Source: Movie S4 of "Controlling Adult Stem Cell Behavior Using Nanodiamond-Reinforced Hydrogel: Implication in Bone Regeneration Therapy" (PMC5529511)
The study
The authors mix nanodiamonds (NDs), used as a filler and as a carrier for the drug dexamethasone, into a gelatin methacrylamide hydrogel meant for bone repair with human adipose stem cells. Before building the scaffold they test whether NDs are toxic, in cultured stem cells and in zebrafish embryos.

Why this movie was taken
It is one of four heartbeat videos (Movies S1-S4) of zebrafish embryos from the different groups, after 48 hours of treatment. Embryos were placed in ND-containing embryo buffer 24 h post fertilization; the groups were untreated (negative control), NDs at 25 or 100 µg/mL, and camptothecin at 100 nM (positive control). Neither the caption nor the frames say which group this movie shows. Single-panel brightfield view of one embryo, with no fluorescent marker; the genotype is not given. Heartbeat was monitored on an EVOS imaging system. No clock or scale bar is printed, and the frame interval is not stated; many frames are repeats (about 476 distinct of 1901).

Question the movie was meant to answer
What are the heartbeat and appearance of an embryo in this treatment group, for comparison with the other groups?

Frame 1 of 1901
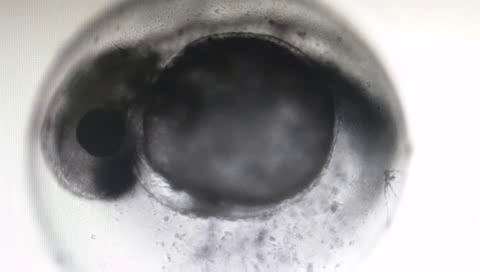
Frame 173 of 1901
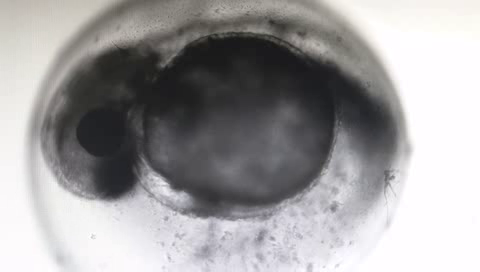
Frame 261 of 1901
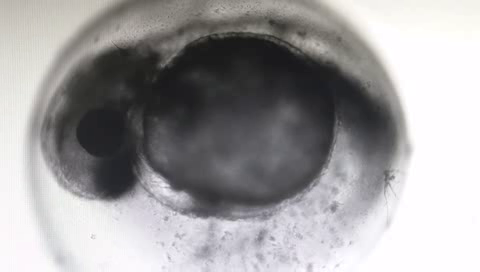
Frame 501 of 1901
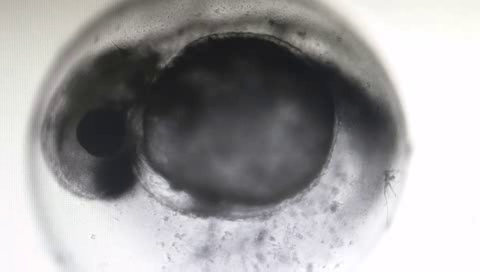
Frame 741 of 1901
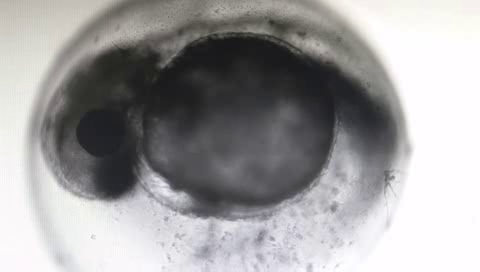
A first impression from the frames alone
The body form looks like an embryo of roughly 30 h, not 72 h, as if development slowed soon after treatment began. Frames: the eye is about a quarter as wide as the yolk, the head is still curled down on a bulky yolk, and the embryo is still in its chorion, yet the retina is fully dark. Known: retinal pigment starts at about one day, and the head straightens and the eye grows relative to the yolk over the next two days. Inference: growth may have nearly stopped shortly after the 24 h start of exposure while the heart kept working. A replication block such as camptothecin could do this, but general delay or a mis-stated age could too. Tilt and chorion confinement could exaggerate the bend and the small eye.

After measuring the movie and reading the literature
Stunted, small-eyed fish embryo is the poison control
The one unhatched, small-eyed zebrafish embryo in Movie S4 looks like the same embryo that the paper's Figure 3D labels as its camptothecin (toxic control) group, so its stunted form is most likely ordinary drug toxicity, though no test here shows how the drug did it.

What cannot be settled comes first. Whether dividing cells died, merely stopped, or the animal was only late needs stained, side-on siblings; the movie has one embryo, with a rolled head, and no stain. The drug as cause is likewise inferred.

The description holds for 1 of 1 embryo in Movie S4. It is in its chorion, bent over a bulky yolk, with a fully dark eye about a quarter of the yolk's width (49 of 192 px), unchanged in 48 of 48 sampled frames. None of the 3 embryos in the other movies looks like this: all are hatched with large eyes.

The source paper largely explains it. The Fig. 3D panel '+ Ctrl, 24 hr' shows the same pose, second-eye patch, bright heart crescent, debris field and chorion nub; four hand-read distances fit a single image stretch. S4 is therefore very probably the camptothecin control.

Two observations do not help that assignment. The heart beats every 25 file frames or so; with the frame rate unknown, it matches the roughly 30 per minute plotted for camptothecin only at about 14 frames per second, and typical rates of 30 or 60 would give 72 or 143. Specks also lie inside the S4 chorion, so the absence of particles is not a clean criterion. The image match carries the claim.

Is it a delayed 30 h embryo? That stage is not confirmed. By the figure's scale bar the eye is about 0.14 x 0.16 mm, against about 0.22-0.26 mm in three embryos pictured at 0 h. If right, the eye shrank rather than paused. But these are hand readings, comparing a dark disc with paler outlines, possibly in different animals, so this is about even odds.

Camptothecin at this age and dose range induces p53 targets and apoptosis within hours (PMC11166285), and mutants in replication and other essential genes end with small heads and eyes and delay. The stunted form is thus an expected kind of result; what remains new is at most the later, small-eyed appearance of this one animal.

Age is also uncertain. The movies are described as 48 h of treatment, yet S4 looks the same as a panel labelled 24 h, and S2 resembles the ND 25 panel turned around. Either the animals stayed still for a day or one label is wrong.

The paper pictures the phenotype but, in the passages read, does not describe it; its supplement has no zebrafish data. This is ordinary positive-control toxicity, of low interest. Scaled side views of several siblings at 24, 48 and 72 h would separate shrinkage, arrest and delay.

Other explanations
1) Plain delay or arrest near 30 h (the first reader's form): fits posture, yolk and chorion; the apparent eye size below 0 h and full pigment speak against a pure delay, but that size comparison rests on one embryo and hand readings. 20%.
2) Mis-stated age: partly likely. The text describes movies after 48 h of treatment, yet S4 looks the same as the panel labelled 24 hr, and S2 resembles that row's ND 25 panel turned 180 degrees. Either animals stayed still or a label is off (about 50% that a label is inconsistent). As sole cause of the form 5%, because 3 of 3 same-row embryos are hatched with large eyes.
3) Tilt, chorion confinement, image stretch: head roll and stretch are real and spoil angle staging; sole cause 5%.
4) Nanodiamond effect: both movies with particles and both ND panels show hatched, large-eyed animals; under 3%. A sickly individual unrelated to drug also cannot be excluded with n = 1.

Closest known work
Nearest: PMC11166285 (opened by passages): camptothecin from about 22-24 hpf, 0.1-1 uM, p53 target induction and apoptosis; same drug, age and dose range, but scored within hours, not body form at 48-72 h.
PMC11565048 (opened by passages): RNA-seq after 4 h of 1 uM camptothecin at 24 hpf; apoptosis and cell-cycle terms up; no later morphology in the passages read.
PMC3013139 (opened by passages): 157 of 315 mutants share brain necrosis, then smaller head and eyes and developmental delay; genetic, not drug.
PMC7270345 (opened by passages): GINS replication mutants with tectal apoptosis and smaller eyes lacking progenitors; same kind of phenotype, different route.
PMC3474755 and PMC12755749 opened by passages: no direct match.
PMC8000245 and PMC12410486 seen only as search abstracts.
Left as new: at most the later, small-eyed form of one camptothecin-treated embryo.

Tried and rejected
Clocking S4 against S1's heart: S1 shows three interlocked frequencies (0.122, 0.086, 0.037 per file frame), read as undersampling, so no ratio. Converting S4's 25-frame beat to a rate: frame rate unknown; 30 or 60 frames/s would disagree with Fig. 3E's +Ctrl value. Heart rate in S2 and S3: no clear beat under body and fin motion. Staging by head-trunk angle: head rolled. Pixel registration of figure to movie: the figure was not used in the sandbox, so the match is by eye plus 4 landmark distances. One script gave no output and was rerun.

